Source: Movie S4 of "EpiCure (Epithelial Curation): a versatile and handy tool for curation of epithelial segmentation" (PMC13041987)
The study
The authors present EpiCure, a napari plugin for manually checking and correcting the segmentation (cell outlines) and tracking (cell identity over time) of 2D movies of confluent epithelia, and try it on tissues from several animals.

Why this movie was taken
It is the quail example, a small crop of extraembryonic tissue from a gastrula-stage embryo, taken from an earlier study. No perturbation is mentioned. Left panel: raw fluorescence of membrane GFP (grey), which marks cell contours. Middle ("Uncorrected"): the automatic segmentation before correction. Right ("Corrected"): the same after manual curation in EpiCure. In the segmented panels each colour is one cell identity; colours are arbitrary labels, so the same cell can have different colours in the two panels. The printed clock runs from 0 to 174 min over 30 frames, about 6 min apart. Scale bar 15 µm.

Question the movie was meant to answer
How do the cell outlines and identities over time compare before and after manual curation, and how does each compare with the raw membrane signal?

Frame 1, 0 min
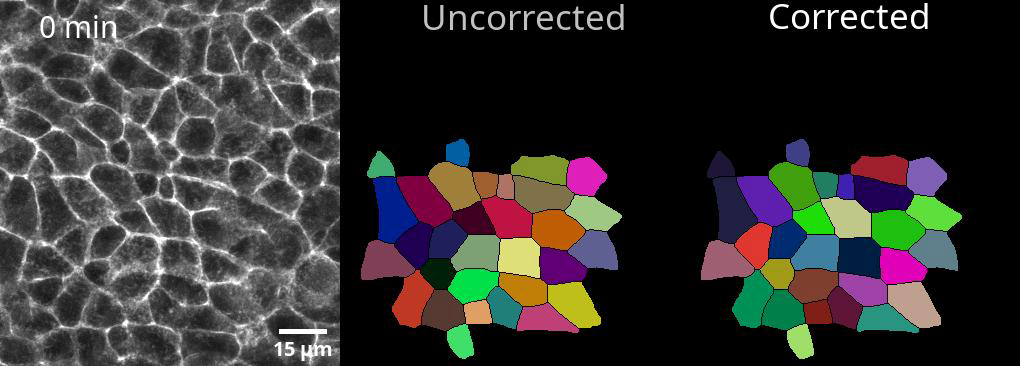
This is a sheet of extraembryonic epithelium from a gastrulating quail embryo, seen face-on, its cells sealed side to side by adherens and tight junctions. In chick gastrulae, cells at the rim crawl outward over the vitelline membrane and pull this tissue, whose own cells carry little active myosin and stretch thin (PMC12137940); the quail sheet is probably strained in a similar way. Membrane GFP marks the contours of the cells but does not report tension. Cells can accommodate strain by changing shape or apical area, dividing, exchanging neighbours and sometimes leaving the layer. Each event alters the contact network, so following it requires accurate outlines and continuous identities, which is what the comparison before and after curation tests.

At the start the sheet is confluent, with no gaps, and its cells are irregular polygons, mostly about 10–15 µm across, meeting at bright vertices. Sizes vary: two small adjacent cells near the centre could be recent daughters or cells with shrinking apical surfaces, and a large rounded cell just above the tracked patch is probably preparing to divide. One frame cannot settle either. The patch of 31 tracked cells has nearly identical outlines in both segmentations, so the automatic method reads these contacts much as the curator does, and differences in identity can only emerge with time.

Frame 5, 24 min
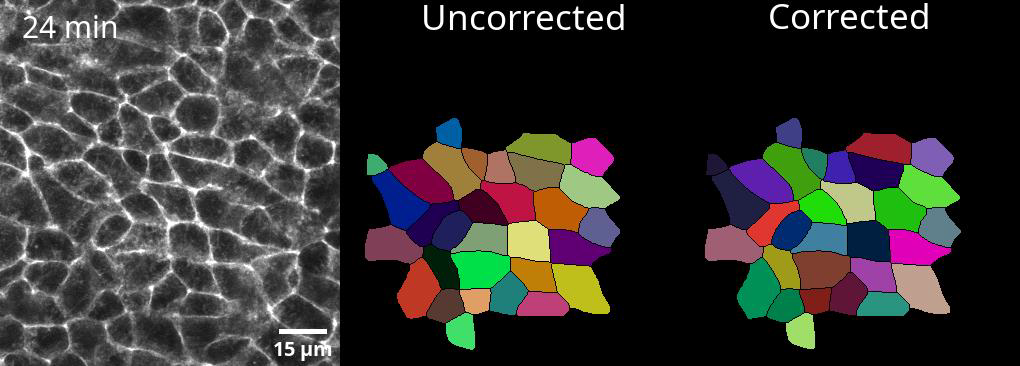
The sheet keeps its contacts sealed while its cells remodel and begin to exchange neighbours. In the left of the patch, two cells that shared a contact of about 6 µm lose it, and the cells on either side touch instead: one of them lengthens into the gap, completing a neighbour exchange by 24 min in both maps. The membrane is faint there, so the exact moment is uncertain. In the lower left, another contact of 5–7 µm also closes by 24 min. Such exchanges let a sealed sheet yield to strain without tearing.

Of the two small central cells, one roughly doubles its apical area, mostly by 12 min, which argues against shrinkage for that cell; the pair may be daughters re-expanding, although no division was seen. A small cell at the patch's upper left loses apical area, from constriction or compression by neighbours; extrusion is possible but not shown. The rounded cell above the patch has not divided.

Both maps keep the same 31 identities. Their outlines differ briefly at 18 min, when automatic segmentation leaves a small wedge unlabelled at the site of the exchange and the curated map assigns it to an existing cell. By 24 min they agree again, so this is a lapse at a faint contact rather than a tear or a new cell.

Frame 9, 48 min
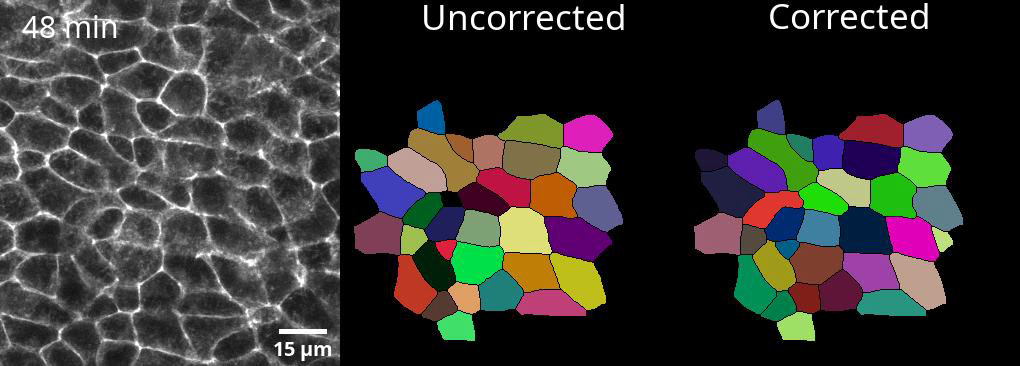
The epithelium stays sealed while new small apical surfaces open among established cells. In the curated map, two appear in the lower left at 30 min, one of them only a speck, and both enlarge by 48 min, the larger roughly doubling to about 50 µm². They may be cells re-expanding a narrow apex or rising from just beneath the surface; no parent cell is seen splitting, so division is unsupported. Beside them, a cell stretches into an arch around its neighbour, probably squeezed as contacts rearrange.

The shrinking cell at the patch's upper left has regained area, which argues against extrusion. The rounded cell above remains undivided.

Automatic tracking now fails: it fuses the arching cell with its neighbour at 30 min, relabels both at 36, loses the cell above them at 42, then restores it under a new identity. It labels the small cells only by 48 min. The curated identities persist, so these apparent losses and births are segmentation errors, not cell turnover.

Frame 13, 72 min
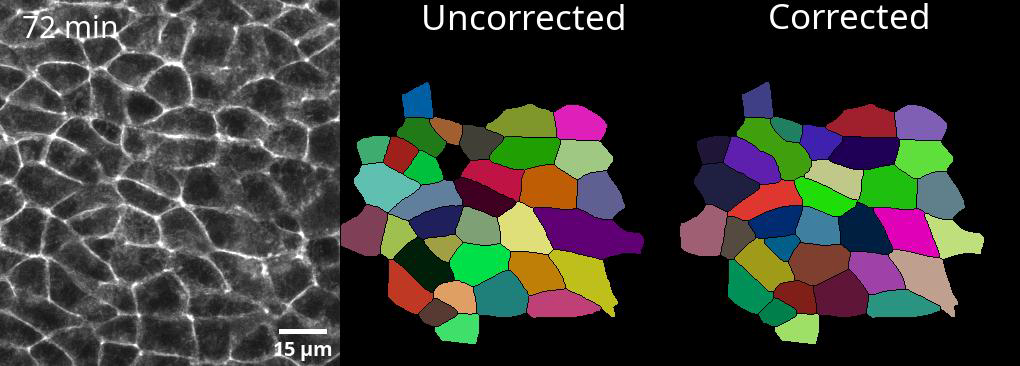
The sheet stays sealed while its cells stretch and, in places, change neighbours. The patch's upper cells move about 4–6 µm away from a nearly stationary lower edge, a gradual shift consistent with tissue strain. Right of centre, a contact about 7 µm long at 48 min shrinks until four cells meet at a single bright vertex by 66 min, the midpoint of a neighbour exchange; membrane GFP shows the contact closing. The arching cell straightens into a slanted band, so it was probably being drawn out along with its neighbours.

At the right margin, a small cell expands its apical surface several-fold in the curated map, perhaps by re-expanding or by emerging from under its neighbours. Its border with the cell beside it is barely visible in membrane GFP here, so part of that growth may be where the curator placed the line. Automatic segmentation merges the two.

The rounded cell above the patch looks more angular and remains undivided, weakening the mitotic reading.

Automatic errors multiply: it drops the arching cell at 54 min, fuses it with its neighbour at 60 and separates both under new identities at 66. At 72 min it cuts two upper-left cells, leaving part of one unlabelled. Curation keeps each whole, so division is unsupported there.

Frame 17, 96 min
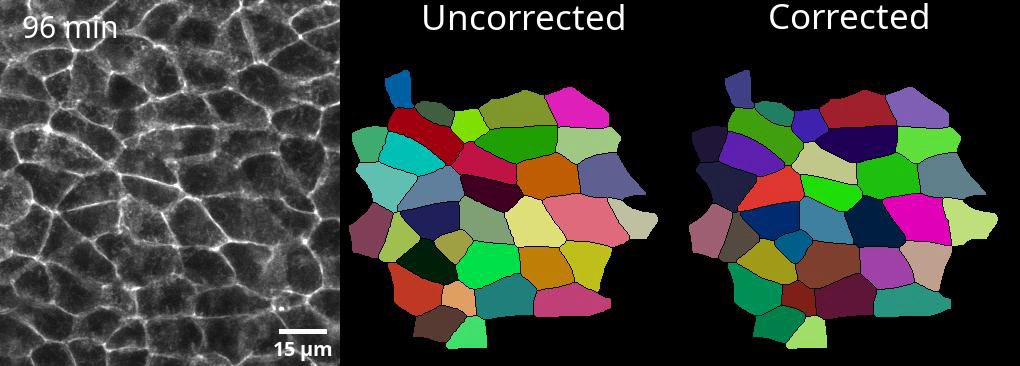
The epithelium continues to strain without visibly opening. The tracked patch's upper edge moves another 3–4 µm outward while its lower edge shifts only slightly, and cells are at their most elongated, several upper ones lying side-to-side. Stretch and growth go together: cells followed from the start now have about 1.5 times their original summed apical area. The four-cell vertex right of centre resolves by 84 min, when a new contact about 4 µm long separates the former neighbours, completing that exchange.

A small cell at the lower left roughly doubles its surface. One near the lower right loses its tapering tail in both maps, mostly by 84 min, but the membrane on that side is hazy, so a redrawn faint contact is likelier than constriction. At the left margin, an untracked cell looks round and brightly outlined at 96 min, perhaps rounding for mitosis, though no division is seen.

Automatic tracking restores the two cut upper-left cells at 78 min under new identities. It then repeatedly splits and fuses the right-margin pair, leaves part unlabelled at 84, and briefly fuses another upper pair at 90. The curated cells persist, so these apparent fusions and divisions are probably errors at weakly marked contacts.

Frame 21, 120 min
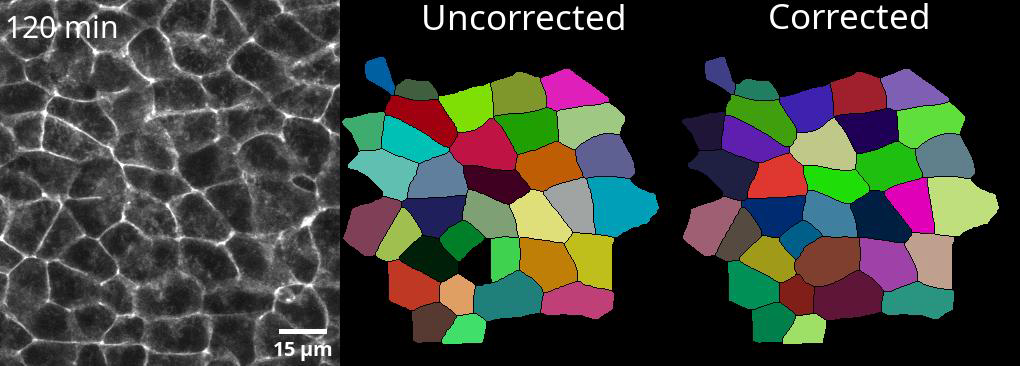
The sheet redistributes apical area while staying confluent, and part of the earlier side-to-side stretch reverses. Two elongated upper cells withdraw their left ends: the outer one shortens from about 22 to 17 µm, starting by 108 min, and the one beneath it from about 25 to 19 µm, mostly at 114. A small neighbour to their left about doubles its surface and the inner cell loses its contact with it, while the cell below extends into the remaining space. Local junction contraction, neighbour expansion or both could drive this; membrane GFP cannot separate them. The upper edge still moves roughly 5 µm outward over a nearly fixed lower edge, so stretch now runs more toward that edge.

Near the lower right, the cell that had lost its tail regains the area in a single step at 102 min, in both maps, which fits a redrawn faint contact better than constriction. At the right margin, the small cell keeps enlarging as its neighbour narrows; the abrupt first step may include redrawing too.

Automatic tracking renames that pair, splits an upper cell at 114 min, and absorbs a small central cell into its neighbour. At 120 it restores the small cell under a new identity but leaves part of the neighbour unlabelled. Curation keeps all these cells, so neither division nor extrusion is supported.

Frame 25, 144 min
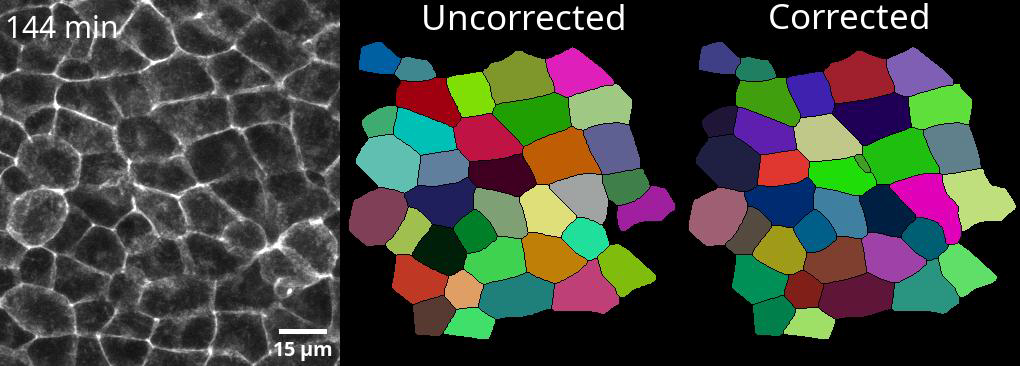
A tracked cell at the lower right divides, the first division in the patch supported by both maps. From 126 to 138 min it swells, squares up and then rounds, its membrane outline brightening. This is consistent with mitotic rounding, in which cortical tension and internal pressure rise. By 144 min it has pinched into two daughters lying diagonally, with bright membrane at the narrow neck. The neighbour above now reaches toward that neck, probably drawn in by the contractile furrow; in avian epiblast, such divisions help cells rearrange. Two left-margin cells also become rounder and brighter, probably entering mitosis, though neither divides here.

In the curated map, a tiny surface opens at a central vertex from 132 min, perhaps a cell emerging. The upper edge advances about 6 µm farther.

Automatic tracking gives both daughters new identities, but misses the tiny cell, drops and renames an upper-left cell, and falsely splits the right-margin cell beside the real division.

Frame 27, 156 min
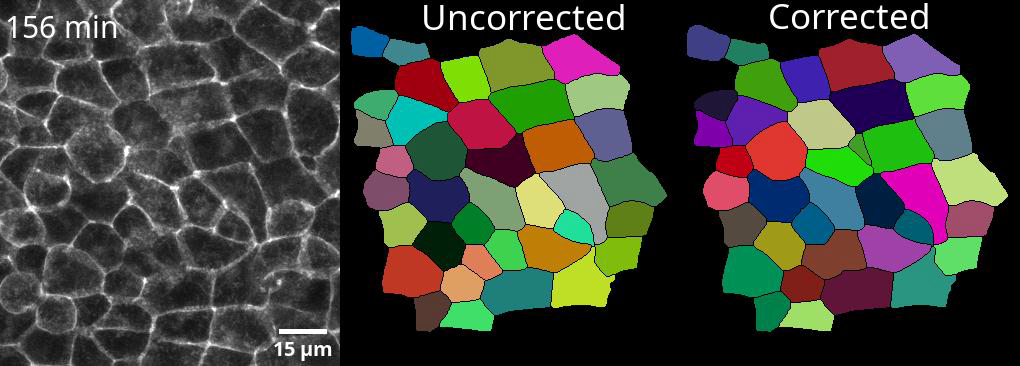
Mitosis is now frequent, especially along the left margin. The two cells that had rounded there divide, confirming the earlier reading. The upper is already two separate cells by 150 min. The lower is then dumbbell-shaped, as expected when the cytokinetic ring tightens, and by 156 it is two small round daughters, one of which leaves the curated map though membrane GFP still shows it. Below them, a large untracked cell becomes two round cells by 156, probably a third division. On the right, a large bright untracked cell, round at 150, is replaced by smaller cells by 156, so it has probably divided too.

The sisters born at the lower right no longer touch: their contact falls from about 6 µm at 144 min to none by 156, as the neighbour above reaches the vertex between them. Rounded mitotic cells hold their neighbours weakly, which in chick epiblast lets others slip between daughters (PMC7511600).

Beside the left daughters, a tracked cell roughly doubles its apical area within 6 min and becomes round, probably mitotic rounding. The tiny central surface keeps enlarging in the curated map, but membrane GFP outlines only part of it.

Automatic tracking catches the upper division but misses one lower daughter, renames the rounding cell and cuts several undivided cells.

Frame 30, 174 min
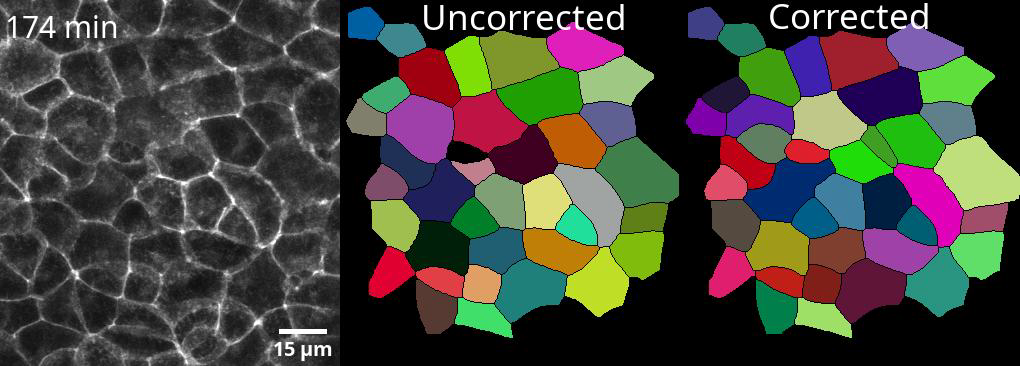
Two more tracked cells divide on the left side. The cell that swelled earlier stays round through 162 min, then becomes two daughters by 168, confirming mitotic rounding. The squarish lower-left cell, already enlarged, divides on the same schedule. Division is not confined to the left: an untracked cell just below the patch's lower-right edge rounds by 162 min and is two round cells joined at a bright neck by 168.

By 174 min the lower-left daughters turn angular as cortical rounding probably relaxes, and their shared contact shrinks from about 4–5 µm to under 1 µm while cells above and below press in. This repeats what happened to the lower-right sisters, and in chick epiblast such separation rearranges the tissue (PMC7511600). Between the upper daughters, the cell below also enlarges, while one daughter's apical area falls by roughly 40%. That could be squeezing or constriction; extrusion is not shown. The inserted central surface is larger by 174 min, though still faintly outlined on one side.

Both maps catch both tracked divisions. Automatic tracking then loses the small upper daughter, fuses its sister with a neighbour and passes the sister's identity to another cell. Curation preserves the lineage, though the sister's contact is faint in membrane GFP.

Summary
This quail extraembryonic epithelium stays continuous while its cells spread, deform, exchange neighbours and divide. Apical spreading dominates: 26 cells followed throughout without dividing nearly double their summed apical area (about 1.9-fold), and the patch becomes about 1.7 times taller and 1.3 times wider, mostly by its upper edge moving away from its lower one. In chick, extraembryonic cells with little active myosin are stretched thin as edge cells crawl outward, and their areas can more than double (PMC12137940); this sheet probably behaves similarly, although membrane GFP shows contours rather than forces. Cells become more elongated until about 90 min, then partly relax. Neighbours exchange in the left of the patch by 24 min and right of centre between 66 and 84 min. Small surfaces appear at 30 min and from 132 min and enlarge, with no parent seen splitting. Tracked divisions came late: one lower-right cell by 144 min, two left-margin cells by 150 and 156 min, and two more left-side cells by 168 min. The lower-right sisters lost contact by 156 min, and the lower-left pair nearly did by 174. No extrusion was demonstrated.

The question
The movie answers this clearly by example, but only partly as a test of accuracy. Both maps agree through 24 min, apart from a wedge left unlabelled at 18 min. From 30 min automatic segmentation merges, cuts or drops cells and renames them, creating false fusions, losses and divisions in every later interval. Curation preserves most identities through stretching, exchange and crowding. Automatic tracking does detect most real divisions (144, 150 and 168 min), but loses or misassigns daughters at 156 and 174 min. Raw membrane GFP supports curation where contacts are bright. Where they are faint, curated areas can jump between frames (lower right at 84–102 min, right margin), and the central inserted surface is only partly outlined. One daughter visible at 156 min leaves the curated map. No error rates or independent reference are shown.

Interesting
1. All five tracked divisions fall between about 144 and 168 min, four on the left. Outside the patch, a cell at the lower right also divides by 168, and probably one at the lower left and one at the right by 156, so the burst is clearer in time than in place. It could reflect local cell-cycle synchrony, a response to stretch, or chance in a small patch. The divisions are well supported, the coordination weakly. Test with a cell-cycle reporter across a larger field, with and without altered tension.

2. Small surfaces open and grow between cells without visible division. Cells may be emerging from beneath or re-expanding narrow apices. I am fairly confident for the two that appear at 30 min, less so for the right-margin and late central ones, whose borders are faint. Test with three-dimensional imaging, mosaic membrane labelling and a tight-junction marker.

3. The same non-dividing cells account for most of the patch's growth, so apical spreading, probably by flattening, contributes more than division or insertion. Confidence is fairly high for area, low for its cause, because cell height and force are not measured. Test by measuring cell height, then blocking edge-driven spreading, division or myosin activity.

